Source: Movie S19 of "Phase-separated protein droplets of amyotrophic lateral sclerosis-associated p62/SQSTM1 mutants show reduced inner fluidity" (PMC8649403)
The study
P62 forms liquid droplets in cells together with ubiquitinated proteins. The authors compare wild-type p62 with mutants carrying changes in or near the regions that bind LC3 (LIR) and KEAP1 (KIR), most of them linked to ALS, frontotemporal degeneration or Paget's disease, and test partner binding, NRF2 activation, autophagic turnover and droplet properties.

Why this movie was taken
It belongs to a FRAP (fluorescence recovery after photobleaching) series, one movie per p62 version. This one is GFP-tagged p62 W338A L341A, a double substitution in the LIR that is not a disease mutation, in transfected cultured human Huh-1 cells. The signal, shown in greyscale, is GFP-p62; the paper calls such round structures p62 droplets. The central portion of the droplet is bleached with a 488 nm laser and then followed. Single panel; the printed clock runs from 0 to 20 min; scale bar 1 µm. The frames carry no mutant label; identity comes from the file order and caption.

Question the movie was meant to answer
After bleaching part of the droplet, does fluorescence there change over time, and if so how fast and how far?

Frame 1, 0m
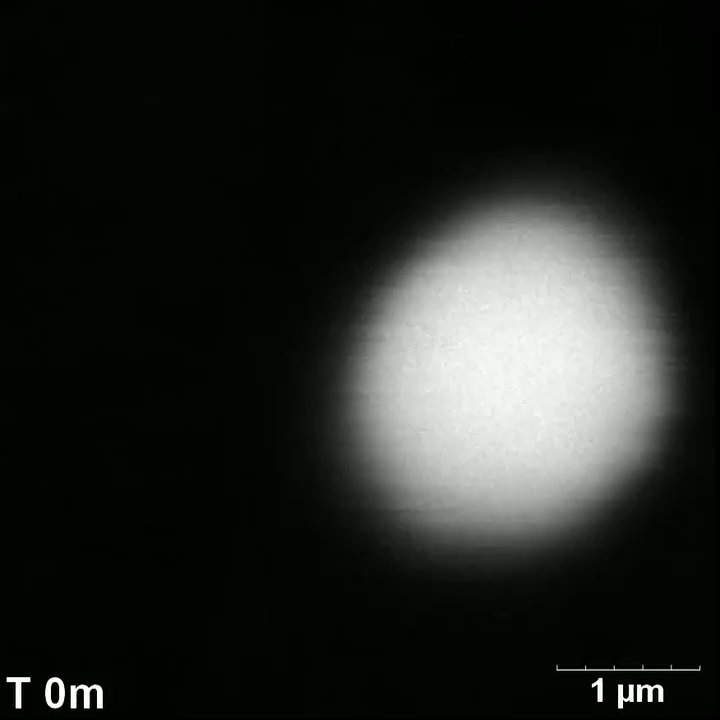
GFP-p62 has condensed here into a single droplet about 2.1 by 2.4 µm across, densely packed compared with the cytosol, where signal is too weak to see at this display setting. From other work, p62 builds such bodies in two steps: its PB1 domains link it into filaments, and its UBA domains bind ubiquitin chains on client proteins, which cross-link the filaments into a condensate (PMC5830917). The LIR normally lets p62 dock onto LC3 on forming autophagosomes, and the neighbouring KIR captures KEAP1, freeing NRF2. W338A and L341A remove the two hydrophobic side chains that anchor the LIR in LC3. In a purified system, p62 with both changes still condensed with ubiquitin chains but scarcely bound LC3-family-coated membranes (PMC7782522), so this p62 should assemble but engage the autophagy machinery poorly.

Bleaching the centre will ask whether p62 molecules inside can trade places with neighbours or with the cytosolic pool. Because bleaching is irreversible, any signal that returns must come from unbleached p62 moving in; a lasting dark patch would mean a network locked in place, while slow filling would mean a viscous or gel-like one.

The droplet appears not yet bleached: p62 signal is highest at the centre and falls gently toward the edge, as expected of a filled, roughly round body seen in a slice of some thickness. An evenly mixed droplet should therefore show a centre about a tenth brighter than its shell. The smooth, slightly egg-shaped outline fits a liquid-like body, but shape alone cannot show that its molecules are mobile.

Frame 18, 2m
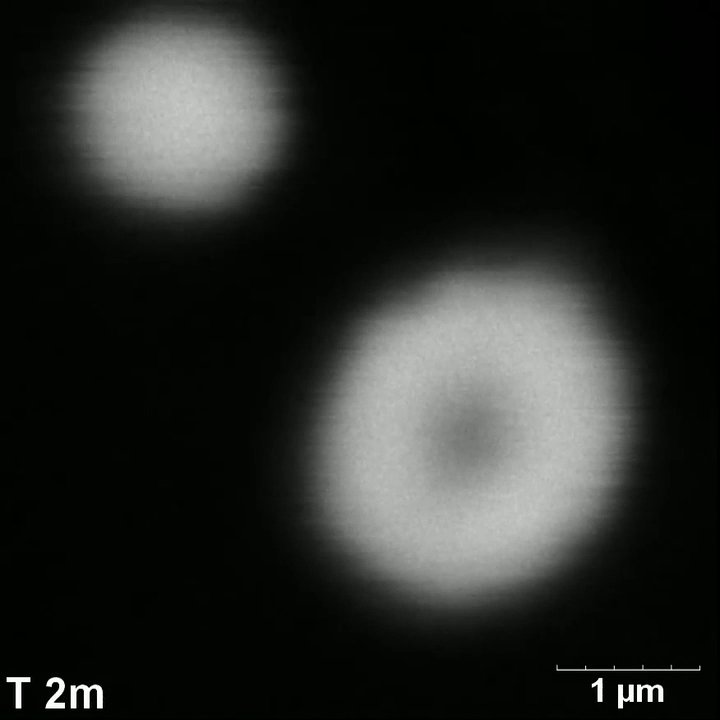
The p62 network is exchanging molecules, but slowly. The laser destroyed GFP in the droplet's core before the second scan, leaving a dark pit roughly 0.7 µm wide at only about a quarter of the shell's brightness. By 2 min on the clock the core has climbed to about two-thirds of the shell, so the pit is clearly shallower, though still distinct. Unbleached p62 is therefore probably moving inward from the surrounding condensate as bleached p62 moves out. A freely diffusing protein would cross this distance in well under a second, so these molecules are probably held back by repeated PB1 and UBA–ubiquitin binding and release. The core brightens at every scan while the section keeps nearly the same size, so rotation or focus drift can explain little of the filling.

The shell also dropped in brightness at the bleach, most next to the target and least at the droplet's edge. That gradient suggests laser light spilled beyond the target, so full recovery to the starting level should not be expected.

A second, rounder p62 droplet has moved into view. It travelled farther than the bleached one, so the two are not simply drifting together, and they have not touched.

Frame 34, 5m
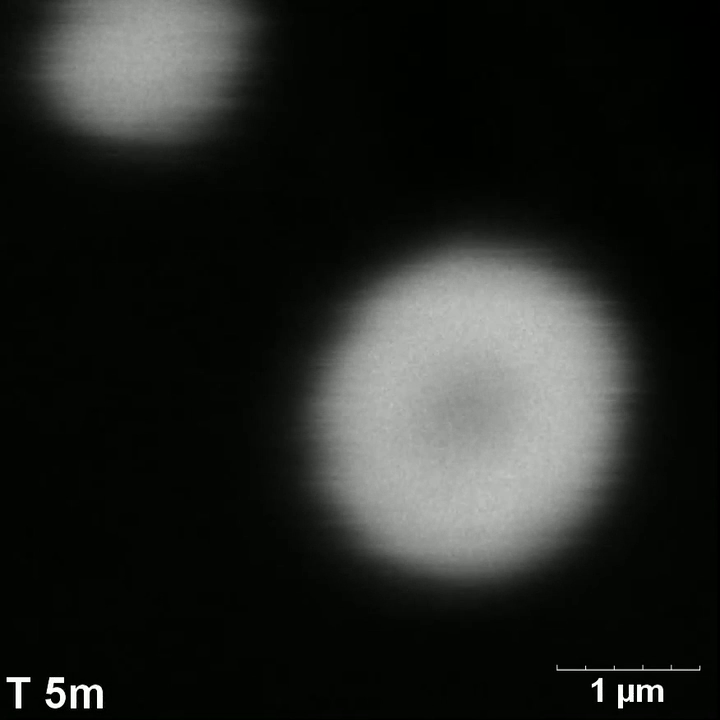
The droplet's p62 is still mixing: by 5 min the core has become a faint shadow about a sixth darker than the shell, where at 2 min it was a distinct pit. To the eye the shadow fills more than it widens, staying about 0.6 µm across at half depth; only against the unbleached profile does it broaden modestly. Some spreading is what diffusion between bleached and unbleached p62 predicts. Filling that outpaces it suggests p62 also enters from above and below the imaged plane, or hops through the condensate between binding sites. The rim does not brighten first, so there is no sign that supply from the cytosol dominates, though some exchange could go unseen.

The core gains brightness steadily while the droplet shifts back and forth, which makes focus drift or rotation a weak explanation for the overall trend. Minutes to cross a few tenths of a micrometre suggests a very viscous condensate, with p62 probably advancing only as its PB1 and ubiquitin contacts break and re-form. Losing the LIR's LC3-anchoring residues has not frozen this network.

The neighbouring droplet wanders without touching the bleached one, so fusion cannot explain the refilling. It also looks dimmer, perhaps from focus or imaging bleaching.

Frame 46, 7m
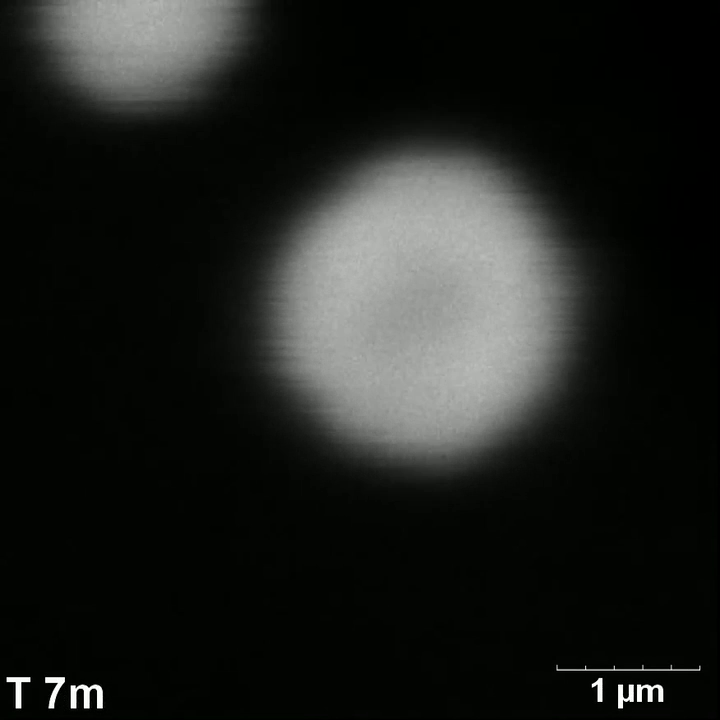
The p62 inside the droplet shows little clear further mixing over this interval, although the core's shadow is fainter at 7 min than at 5 min. Nearly all of that fading comes in one step just after 5 min, when the droplet's section abruptly becomes smaller and dimmer; after that the core stays about a tenth below the shell. Diffusion would not act in one jump, so the droplet has probably turned or shifted in depth, and the true advance is smaller than it looks. A slower rate is still what diffusion predicts as the gradient flattens, and a small, tightly bound p62 fraction could look the same. The shell does not brighten, so nothing points to supply from the cytosol.

The shadow alternates between rounder and slanted and the outline becomes rounder, both consistent with the droplet presenting a different section, so its shape is a poor guide to flow.

The neighbouring droplet comes within roughly half a micrometre, then retreats without contact, so the two had no chance to fuse. It dims on approach and then brightens again, which favours movement through focus over imaging bleaching for its earlier dimming.

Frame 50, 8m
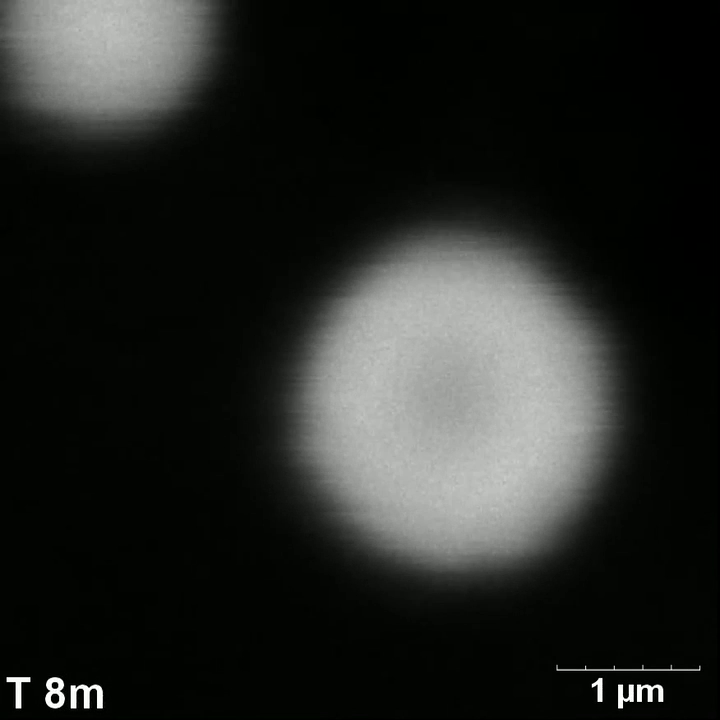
The p62 in the core has made no measurable further recovery over these few tens of seconds. The central shadow persists, and at 8 min it looks at least as distinct from the shell as at 7 min, now rounder rather than slanted. Core and shell brighten together and the droplet's section widens, so it has probably turned or shifted in depth, bringing its mid-plane and more of the bleached zone back into focus. That fits better than a rapid supply of p62 from the cytosol, which should feed the rim first.

A bleach-derived deficit lasting this long still points to slow exchange, but cannot yet separate a diffusion tail from a tightly bound p62 fraction.

The droplet moves about 0.7 µm while its neighbour drifts another way, widening their gap. Both keep smooth, rounded outlines, so each p62 condensate travels as a coherent body, perhaps pushed by cytoplasmic motion.

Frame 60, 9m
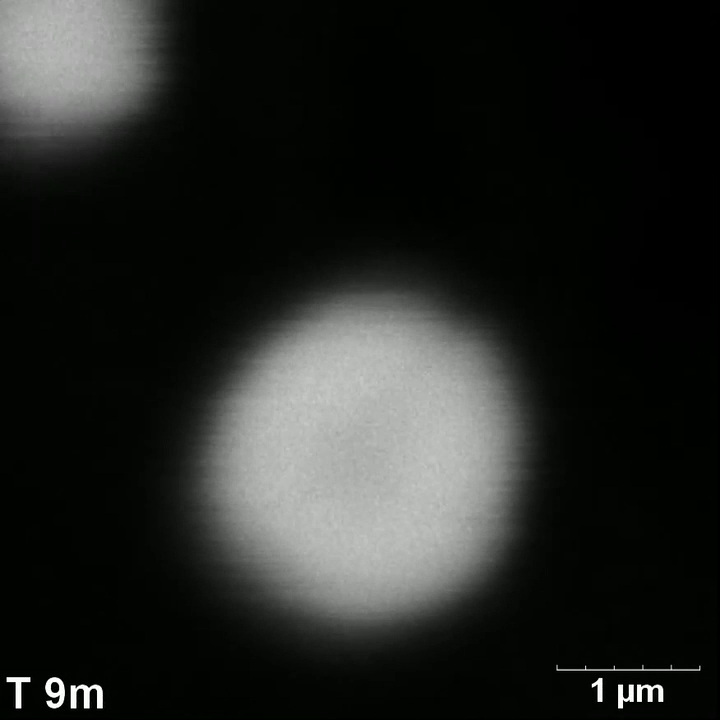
Bleached and unbleached p62 in the core appear to be blending again: the shadow that stood out at 8 min is faint and broad by 9 min, about half as deep relative to the shell. The fading runs through most of the interval, but includes an abrupt loss of contrast late on, as the droplet shifts, and then a slight return. Slow diffusion would not produce that jump, so part of the change is probably rotation or depth, and this interval alone gives no reliable rate.

Even so, the core itself brightens while the section stays about the same size, which weakens the idea of a large, permanently locked p62 fraction. The core is still darker than the shell, whereas before bleaching it was brighter, so mixing is not finished and a small locked fraction could still hide in the remaining shadow. The shell stays about as bright, so nothing points to a surge of p62 from the cytosol.

The droplet ends about 0.7 µm away and remains a coherent, rounded body. Its neighbour also moves but never touches it, so fusion still cannot account for the refilling.

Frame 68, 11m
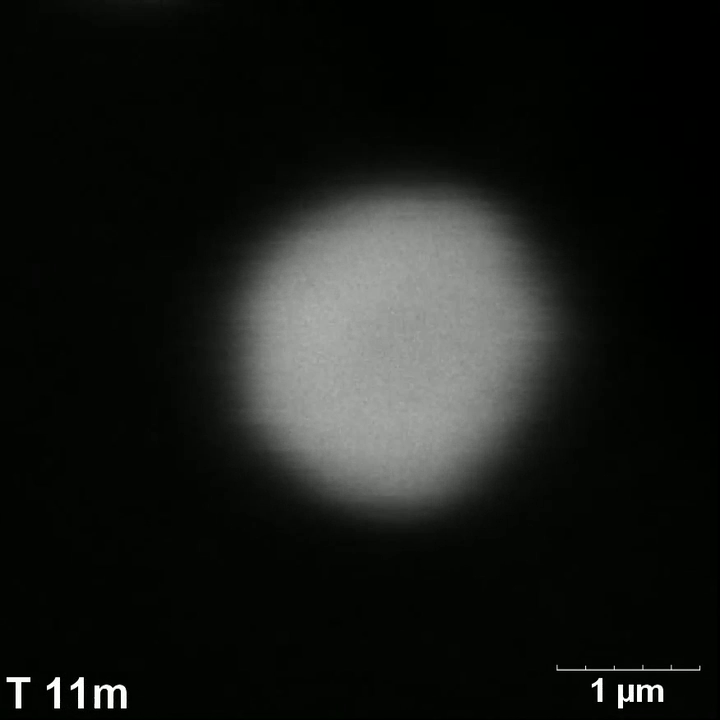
The p62 in the core and shell looks almost evenly mixed by 11 min, but this section is a poor witness. The core's faint deficit persists through most of the interval, then nearly disappears just as the droplet loses about a sixth of its brightness, shows a smaller, softer-edged section and turns slightly dimmer on one side. That combination points to the droplet tilting or slipping in depth, which would hide what remains of the deficit. Its neighbour, while still in view, does not dim to match, so bleaching by repeated imaging is the weaker explanation.

Slow diffusion inside a viscous condensate may well have continued, but with the core gaining no absolute brightness, the recovery seen here is only relative to the shell. Nothing suggests a net influx of cytosolic p62.

The droplet moves about 0.8 µm and stays rounded and coherent. Its neighbour moves almost entirely out of view without having touched it.

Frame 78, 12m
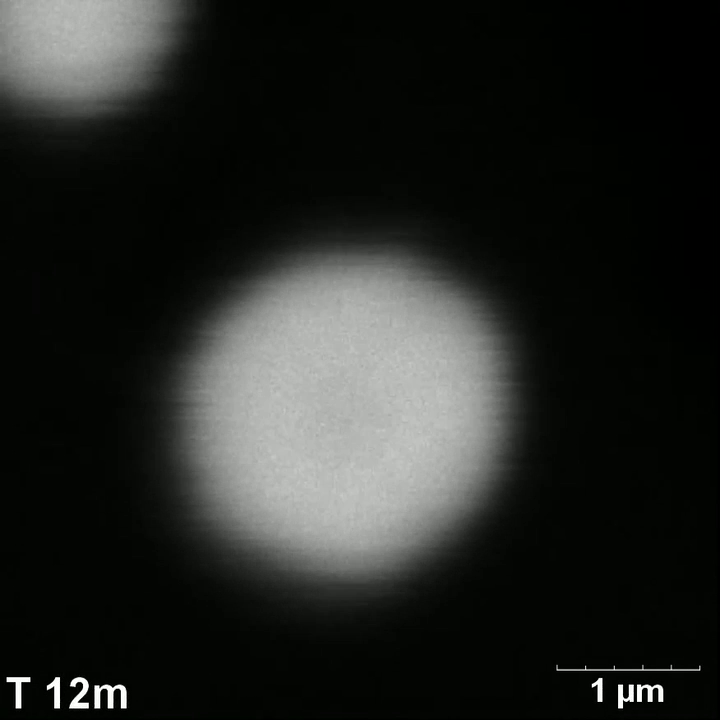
The p62 in the core is still not fully mixed with the shell. A faint central deficit that was almost lost at 11 min is visible again by 12 min, clearest shortly before then and softer at the end. Mixing cannot reverse, so the droplet has probably moved in depth or turned, bringing its mid-plane and the remaining bleached zone back into focus. Core and shell brighten together to their level before the dimming, and the section widens, which supports this over new p62 arriving from the cytosol and over permanent loss by imaging bleaching.

The remaining deficit is small, a few per cent of the shell, so most core p62 has probably exchanged, leaving either a slow diffusion tail or a minor tightly bound fraction.

The droplet's slightly angular outline becomes rounder, through surface-tension relaxation or simply a different section. Its neighbour returns to view but stays more than 1 µm away, so no fusion occurs.

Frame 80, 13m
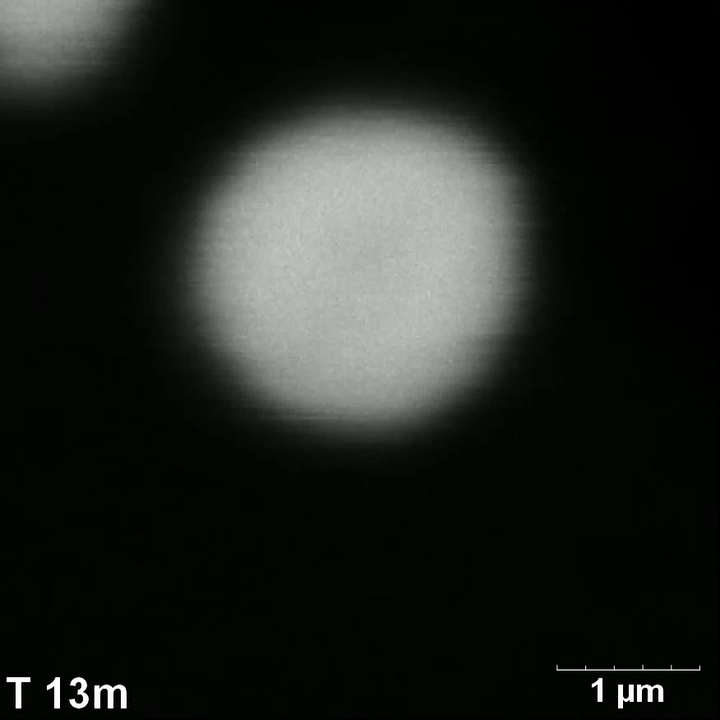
The p62 in the core shows no resolvable further mixing between these two consecutive scans, about 20 seconds apart. A very faint, diffuse central deficit is still there at 13 min, much as at 12 min, and a network this slow would not be expected to change visibly in so short a time. With core and shell so close in brightness, little gradient is left to drive net exchange, so molecules could still be swapping places without changing the signal. A small, tightly bound p62 fraction remains possible. Neither core nor shell brightens, so there is again no sign of net p62 supply from the cytosol.

The droplet moves about 1 µm, its largest step between scans so far, yet stays rounded and carries its faint deficit along near its centre. The condensate therefore travels as a unit, probably pushed by cytoplasmic or whole-cell motion. Its neighbour shifts less, so the gap narrows to just over 1 µm, still without contact or fusion.

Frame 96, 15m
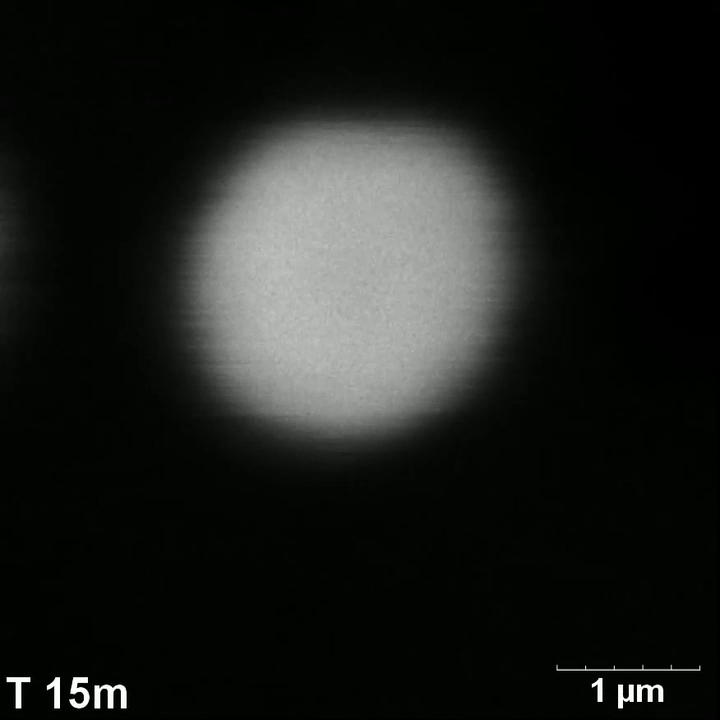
The p62 in the core is close to evenly mixed with the shell, and any further exchange is now almost invisible. The faint central deficit persists through most of these two minutes and is barely distinguishable at 15 min. That last softening is no larger than earlier focal swings, so it does not establish a new step of recovery. It fits a slow diffusion tail, although a minor, tightly bound p62 fraction is still possible. Neither core nor shell brightens, so net supply from the cytosol remains undetected.

The droplet shifts by a few tenths of a micrometre and back, with its deficit staying near the centre. Its outline turns tapered, rounder, then flatter on one side between successive scans, probably because it moves or turns during scanning; the rounding at 12 min is therefore weak evidence for surface-tension relaxation.

Its neighbour withdraws, returns to within roughly 1 µm, then almost leaves view. The two p62 bodies still move separately and never fuse.

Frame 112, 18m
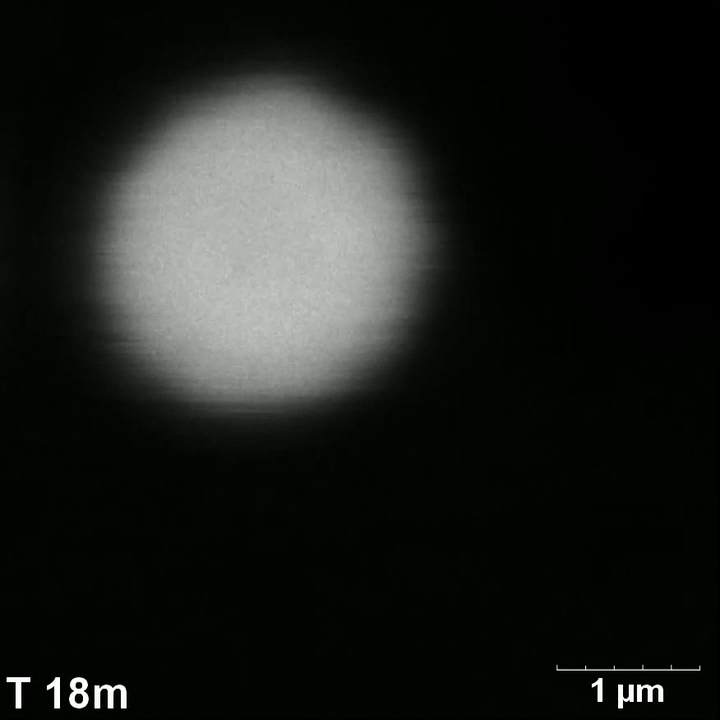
The p62 in core and shell stays close to evenly mixed, with no clear further recovery over these three minutes. The faint central deficit becomes slightly easier to see around 16 min, then softens again and is barely separable from the shell at 18 min. Its return shows that the near-loss at 15 min was not the end of mixing, while the later softening is again within the focal swings. Core and shell end about as bright as they began, so there is no sign of net p62 supply from the cytosol, although balanced exchange would go unseen.

Most core p62 has therefore probably been replaced from within the droplet. The lingering trace still fits either a slow diffusion tail or a minor, tightly bound fraction.

The droplet wanders, ending about 0.6 µm from where it started, and remains one compact body despite small outline changes. Its neighbour leaves view, returns to within roughly half a micrometre, then leaves again, without visible contact or fusion.

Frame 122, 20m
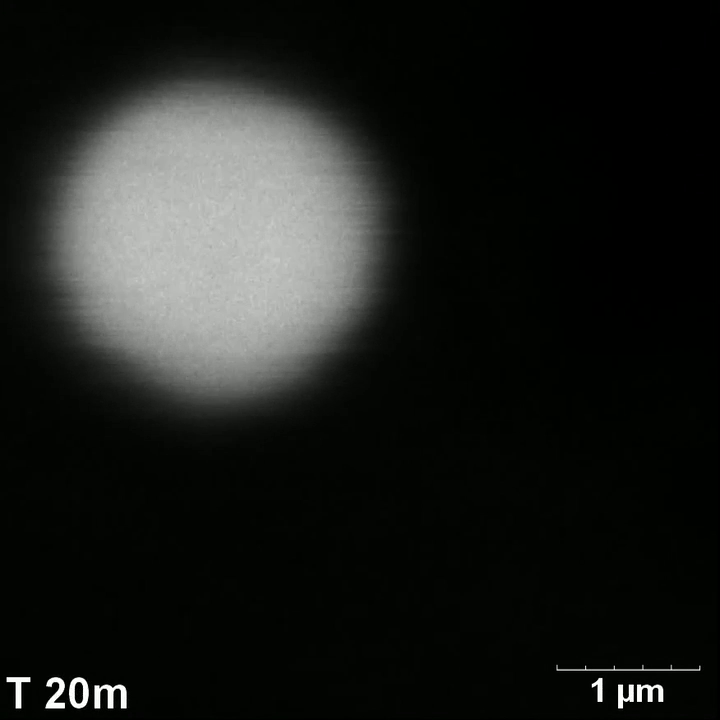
The p62 in the core is now close to fully mixed with the rest of the droplet. A trace of central deficit remains just after 18 min, but over the following scans the core gains more brightness than the shell and by 20 min is slightly the brighter of the two. This moves the droplet back toward its state before bleaching, when the centre exceeded the shell by about a tenth; it has now regained roughly half of that margin. A small focal shift may contribute, and a minor, tightly bound fraction cannot be excluded.

Over the whole movie, half of the core's recovery relative to the shell came in about 2 to 3 min and most by about 5 min, followed by a slow tail. Summed over the imaged section, the droplet's signal ends about where it stood just after the bleach, as expected if p62 is redistributed inside it with little net supply. This droplet therefore behaves as a very viscous, gel-like fluid, probably because p62 moves only as its PB1 and ubiquitin contacts break and re-form. Internal mixing evidently does not require the LIR's LC3-anchoring residues; whether their loss changes the rate needs comparison with wild-type droplets.

The droplet drifts about half a micrometre and partly returns, still compact, with its neighbour out of view and no fusion.

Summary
GFP-p62 W338A L341A forms a dense droplet in the cell. From other work, PB1-linked p62 filaments are cross-linked by UBA binding to ubiquitin chains (PMC5830917), and these two substitutions leave condensation intact in a purified system but nearly abolish binding to LC3-family-coated membranes (PMC7782522). The laser bleached the core before the second scan, leaving it at about a quarter of the shell's brightness; the shell also lost signal, most beside the target, probably from spilled light. By 2 min on the clock the core had reached about two-thirds of the shell and by 5 min about five-sixths. This fits bleached and unbleached p62 trading places inside the condensate, slowed by contacts that probably break and re-form. A slow tail followed, interrupted by swings near 5, 9 and 11 min. Because mixing cannot reverse, these probably reflect the droplet turning or moving in depth. By 20 min the core was slightly brighter than the shell again, though less so than before bleaching. The droplet wandered, ending about 2.3 µm from its start, but stayed compact. A neighbour approached repeatedly without visible fusion.

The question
Yes: fluorescence in the bleached core recovers, over minutes. Relative to the shell it is half recovered in about 2 to 3 min (compare 0, 2 and 5 min), has a deficit of a few per cent at 13 min, and at 20 min has regained roughly nine-tenths of what was lost. Neither core nor shell returns to its brightness at 0 min, and the droplet's summed in-plane signal stays near its level just after the bleach, so the refilling is mostly internal. The movie answers the question for this one droplet, but focal swings make the late tail imprecise, and a small immobile fraction remains possible. In the study's wild-type movie, a bleached core half-filled in about 1 min by the same measure. That hints at slower mixing here, but one droplet of each, with different shapes and bleached spots, cannot establish an effect of the LIR mutation.

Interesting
1. The whole droplet stays dimmer than before bleaching for 20 min. Net supply of fluorescent p62 from the cytosol may be slow, or that pool small. Confidence is moderate: the deficit is steady whenever the droplet is in focus, but depth and imaging bleaching also affect brightness. Bleaching entire droplets, with an unbleached control and z-stacks, would test this.

2. Two p62 droplets move separately and come within about half a micrometre without visible fusion. They are probably not unable to fuse: in the study's whole-cell movie of this same mutant, two droplets touch, merge and round up over roughly ten minutes, while another pair stays close for hours. Here they may be tethered, separated by membranes or cytoskeleton, or simply never collide. Track droplets in 3D with actin, microtubule and ER markers, with and without cytoskeletal drugs.

3. The egg-shaped droplet at 0 min looks rounder at 20 min, with little change in size. Most of the rounding comes between about 5 and 7 min, when the section also shrinks and dims, so a turn or a new section explains it better than surface tension. Confidence is low to moderate. Fast 3D imaging of unbleached droplets, and timing of shape relaxation after fusion, would separate these.

